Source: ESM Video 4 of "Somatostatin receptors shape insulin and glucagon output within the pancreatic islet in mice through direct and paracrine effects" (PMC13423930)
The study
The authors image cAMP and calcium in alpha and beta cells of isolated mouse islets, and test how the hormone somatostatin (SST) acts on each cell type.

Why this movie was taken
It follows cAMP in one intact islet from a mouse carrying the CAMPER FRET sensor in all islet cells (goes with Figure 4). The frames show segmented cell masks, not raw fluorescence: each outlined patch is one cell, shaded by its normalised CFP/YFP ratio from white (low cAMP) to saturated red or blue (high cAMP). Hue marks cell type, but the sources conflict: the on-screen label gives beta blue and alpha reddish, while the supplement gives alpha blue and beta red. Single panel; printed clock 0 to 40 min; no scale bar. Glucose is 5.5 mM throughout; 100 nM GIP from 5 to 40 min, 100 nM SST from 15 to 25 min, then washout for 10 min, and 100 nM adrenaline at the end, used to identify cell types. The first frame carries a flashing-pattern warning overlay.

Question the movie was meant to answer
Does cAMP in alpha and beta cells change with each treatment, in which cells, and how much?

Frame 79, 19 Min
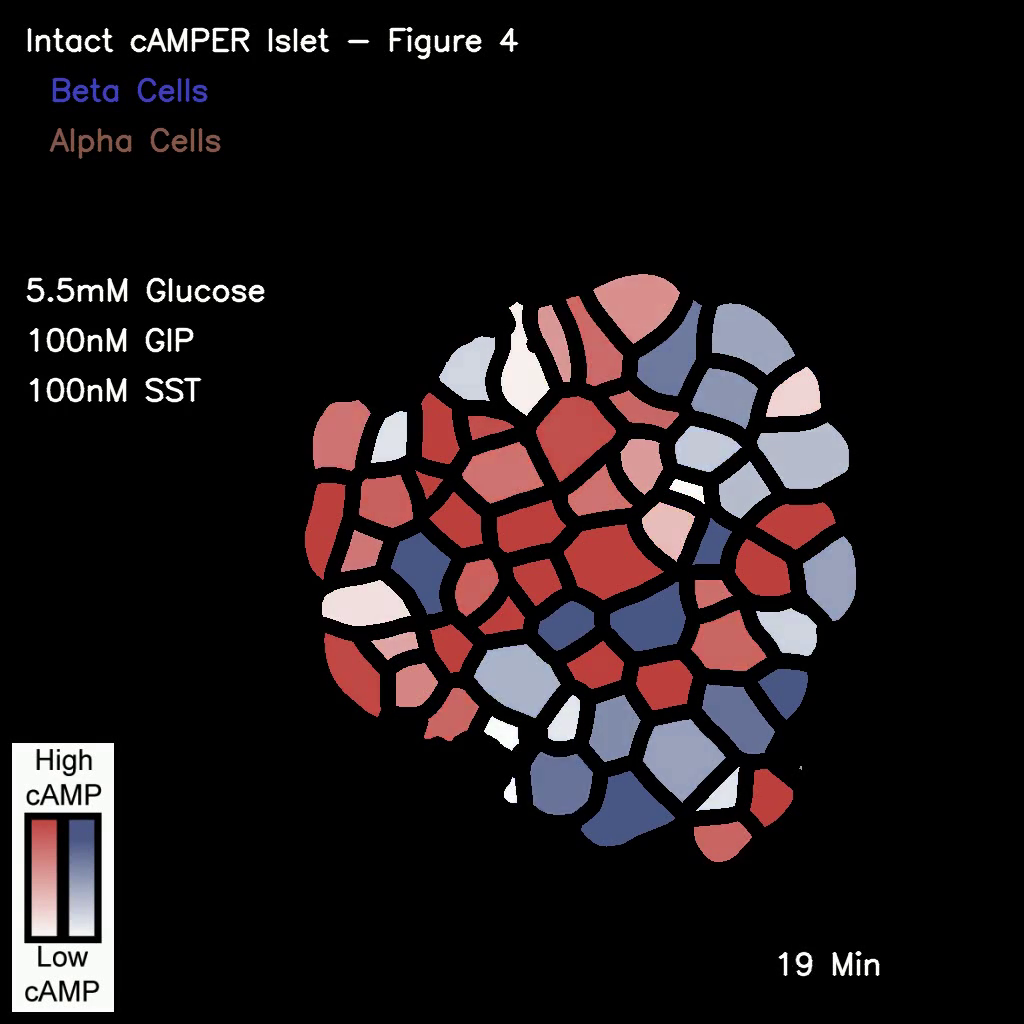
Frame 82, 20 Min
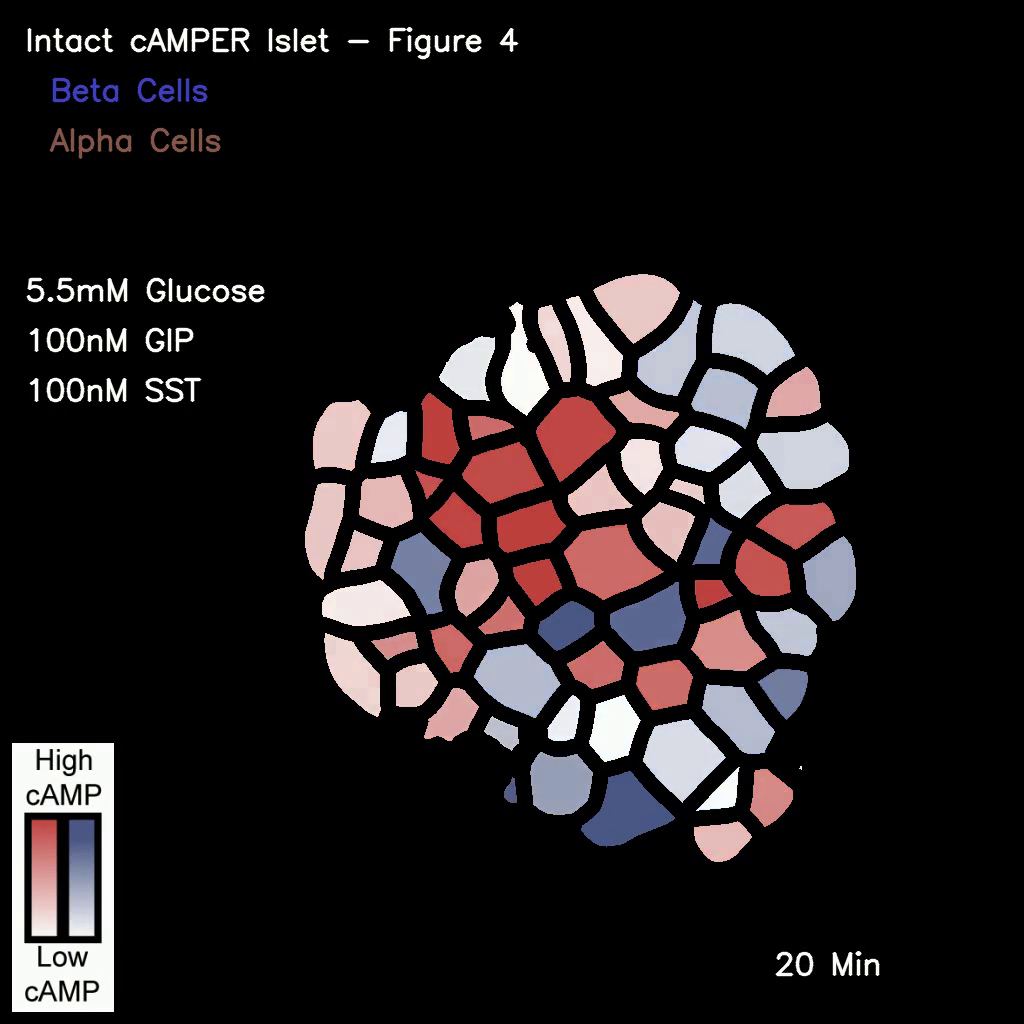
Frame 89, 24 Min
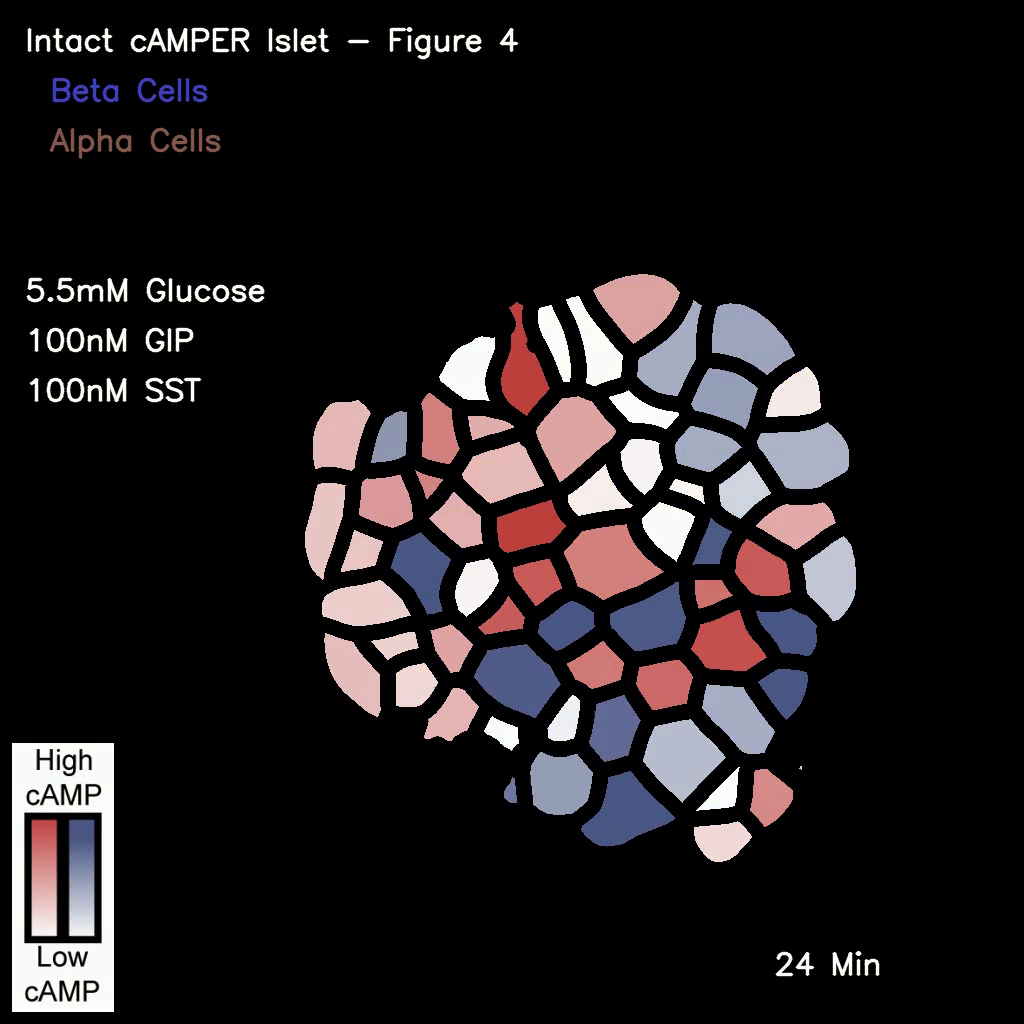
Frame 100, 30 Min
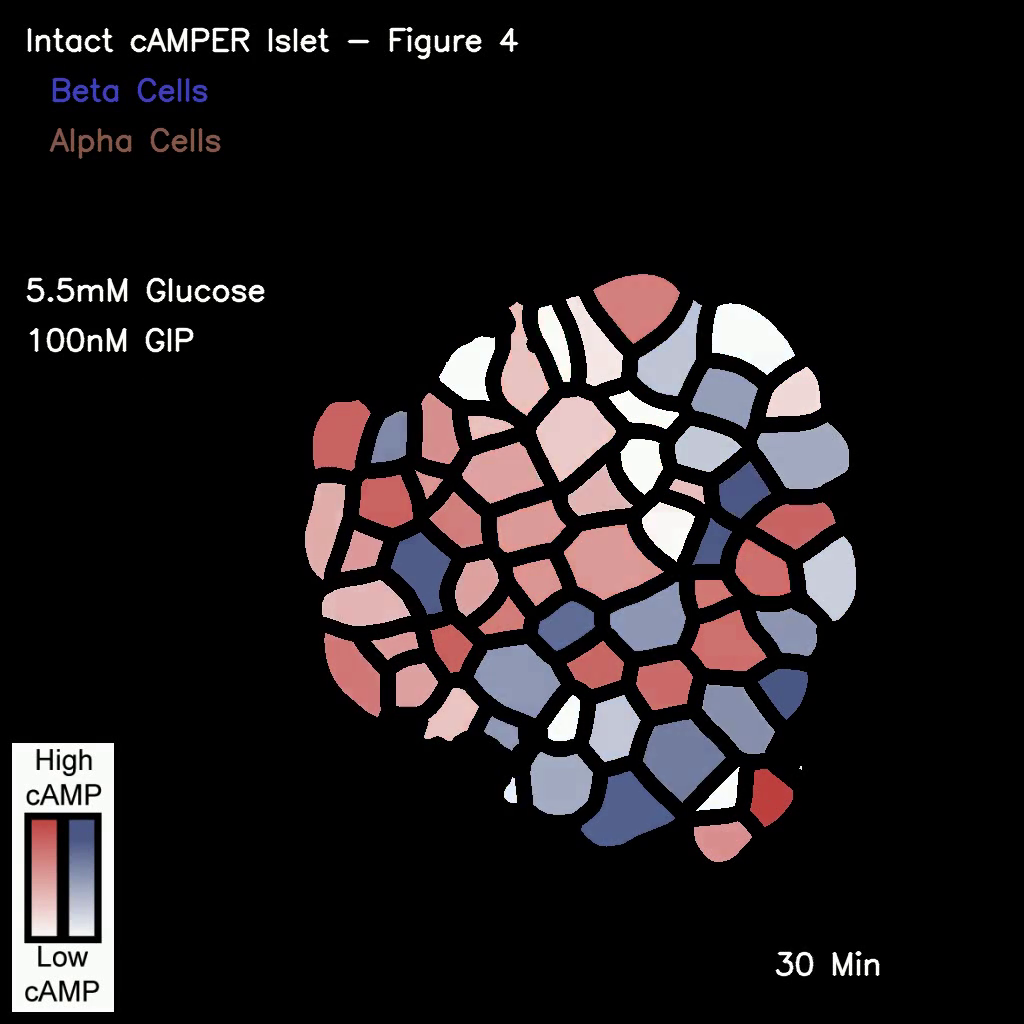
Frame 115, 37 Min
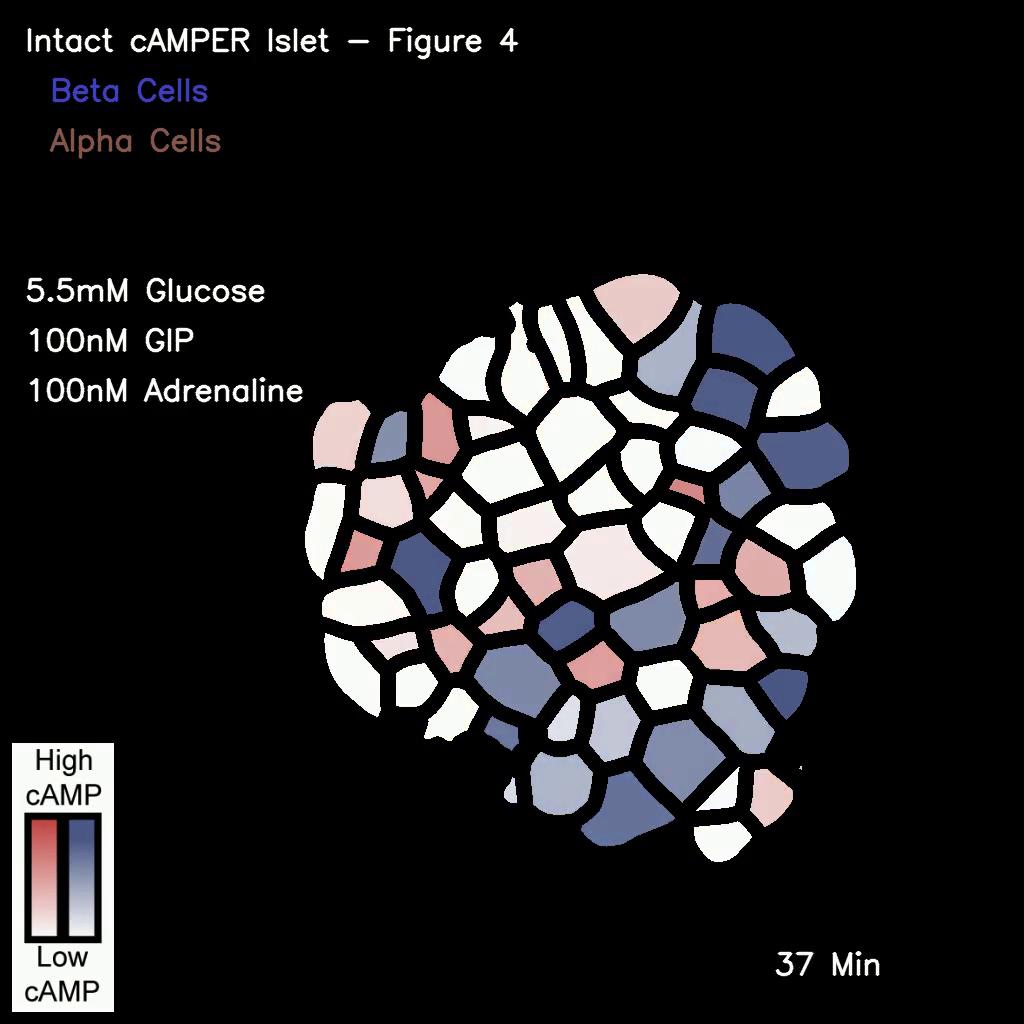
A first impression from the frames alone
Alpha cells partly escape SST while it is still present; beta cells stay suppressed. Seen: the alpha class drops together at 19-20 min and then partly regains cAMP by 24 min with SST still labelled, while beta cells continue down and reach the floor in part of the interior. After washout alpha cells rise only briefly, whereas beta cells hold more of their gain. Inference: different SST receptor subtypes or faster receptor desensitisation in alpha cells, stronger GIP drive, or loss of another paracrine input could explain the difference. A brief solution-change dip could exaggerate the alpha trough. If real, prolonged SST might restrain alpha cAMP only transiently.

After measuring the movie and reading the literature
Alpha-cell rebound is probably a solution-switch dip
Alpha cells do dip and partly recover while somatostatin is still present, but in a second islet they make the same brief dip after solution changes that should not affect them, so the apparent "escape" is probably a switching transient and not lost sensitivity to the hormone.

Somatostatin lowers cAMP in alpha and beta cells. Do alpha cells then slip free while it is still present? The decisive test, a mock solution switch, was not done in this study, so the cause given here is inferred.

Adrenaline identifies blue cells as alpha and red as beta, as the supplement says; the on-screen label is swapped.

The described pattern is mostly there, in one islet. Mean alpha shade falls from 0.78 to 0.47 and returns to 0.58, with 16 of 25 cells rising (p=0.026). Beta cells go on falling, from 0.59 to 0.45, with 8 of 39 rising. After washout alpha cells rise and fall back while beta cells hold their gain. But the alpha rise is one short step: from frame 84 to 96 the slope is zero. Counted strictly as a dip, only 8 of 25 alpha cells qualify. On the paper's own scale the two classes end at nearly the same level under somatostatin.

In the other intact-islet movie alpha cells dip and recover after 5 of 5 solution changes between somatostatin onset and the last antagonist removal, in 14 to 23 of 27 cells. At 64 control frames at most 5 of 27 dip. Two of those changes add and remove an SSTR3 blocker with somatostatin and GIP constant. No SSTR3 protein was detected on alpha cells, and the paper finds no effect of the blocker on their cAMP. Yet 20 and 16 of 27 dip. After the first somatostatin dip, alpha cAMP drifts down: 16 of 27 fall and 5 rise. Fig. 6a also shows a trough, a small rebound and lasting suppression.

Several results count against a switching transient. The washout switch in the main movie gives no dip (6 of 25), adrenaline in the second movie gives none (0 of 27), beta dips are weak, and only 4 of 9 switches in the dissociated beta movie exceed control. Position and neighbours do not explain the alpha bias.

I therefore put a switch transient at about 60%, a real brief overshoot at 20%, and true desensitisation at 7%. What the switch does physically is untested; it could be a short real cAMP fall. Fading GIP drive may explain the lost washout gain, since alpha cells also decline under GIP alone.

The paper plots the trough in Figs 4b and 6a without discussing it. The nearest study reports stable ciliary SSTR3 and cites internalisation of membrane receptors; I found none showing alpha cAMP escape. A mock switch with raw CFP and YFP would settle it.

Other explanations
1. Real brief overshoot of SSTR2 inhibition, then a weaker steady state: about 20%. For: SST onset is the largest alpha dip in ESM Video 6 (23/27) and the only one in ESM Video 4; also visible in Fig. 6a. Against: 2 of 2 near-mock switches give the same shape. Test needed: mock switch.

2. SSTR2 desensitisation, with alpha cells truly escaping: about 7%. For: beta SSTR3 is ciliary and stable. In ESM Video 6, one SST-only window rises 0.39 to 0.46 over about 13 min (16 of 27 up, p=0.007). Against: the other window is flat (0.52 to 0.53, 7 up and 7 down), the first falls, and ESM Video 4 is flat after frame 84. In Fig. 6a alpha cAMP stays suppressed for about 70 min, and removing the SSTR2 antagonist restores inhibition. Test needed: a second SST pulse.

3. Fading GIP drive in alpha cells: about 10% as the main cause. For: alpha falls under GIP alone before SST (p=0.008) and after washout (p=0.0006), which fits the lost washout gain. Against: it works against any rise under SST.

4. Clipping and noise alone: about 3%. For: the strict dip count is only 8 of 25. Against: Fig. 4b shows the trough, and beta cells with equally low troughs do not rise (-0.02, n=19; alpha +0.18, n=14).

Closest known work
PMC13423930 (source, opened): same experiment; trace plotted, trough not discussed.

PMC11914567 (passages opened), nearest for the desensitisation idea: SST lowers cytosolic and ciliary cAMP in islet and MIN6 cells, ciliary SSTR3 is stable with no loss of ciliary response after 18 h, and rapid internalisation of plasma-membrane SST receptors is cited. It does not test alpha-cell SSTR2 over time.

PMC6560012 (passages opened): 1 nM SST lowered cAMP in 13 of 16 mouse alpha cells; SSTR2 antagonists often raised it. In the passages read, no escape and no comparison with beta cells under GIP.

PMC10478741 (search result only): ciliary SSTR3 mediates beta-cell responses.

Left as new: only the note that the plotted alpha trough resembles a transient seen at other switches. No search hit showed alpha cAMP escape from SST.

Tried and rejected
- First script ran out of memory and was rerun. Frames 1-40 are a frozen title still, left out.
- Edge position: the class effect survives radius and x,y terms.
- Shared focus shift: alpha dips do not track neighbouring beta cells, although at frame 193 of ESM Video 6 one side pales in both colours and the class term is not significant there (t=-1.24).
- The same cells dipping each time: only one alpha pair of switches correlates (153 with 193, rho 0.64).
- "Every switch dips": rejected. ESM Video 4 washout, ESM Video 6 adrenaline and 5 of 9 switches in ESM Video 7 show no dip beyond control. GIP onset cannot be judged, since cells start at the floor.
- Limits: class calls in ESM Video 6 are automatic by hue (63 beta, 27 alpha) on clipped shade; ESM Video 7 is one pooled average with overlaid text.

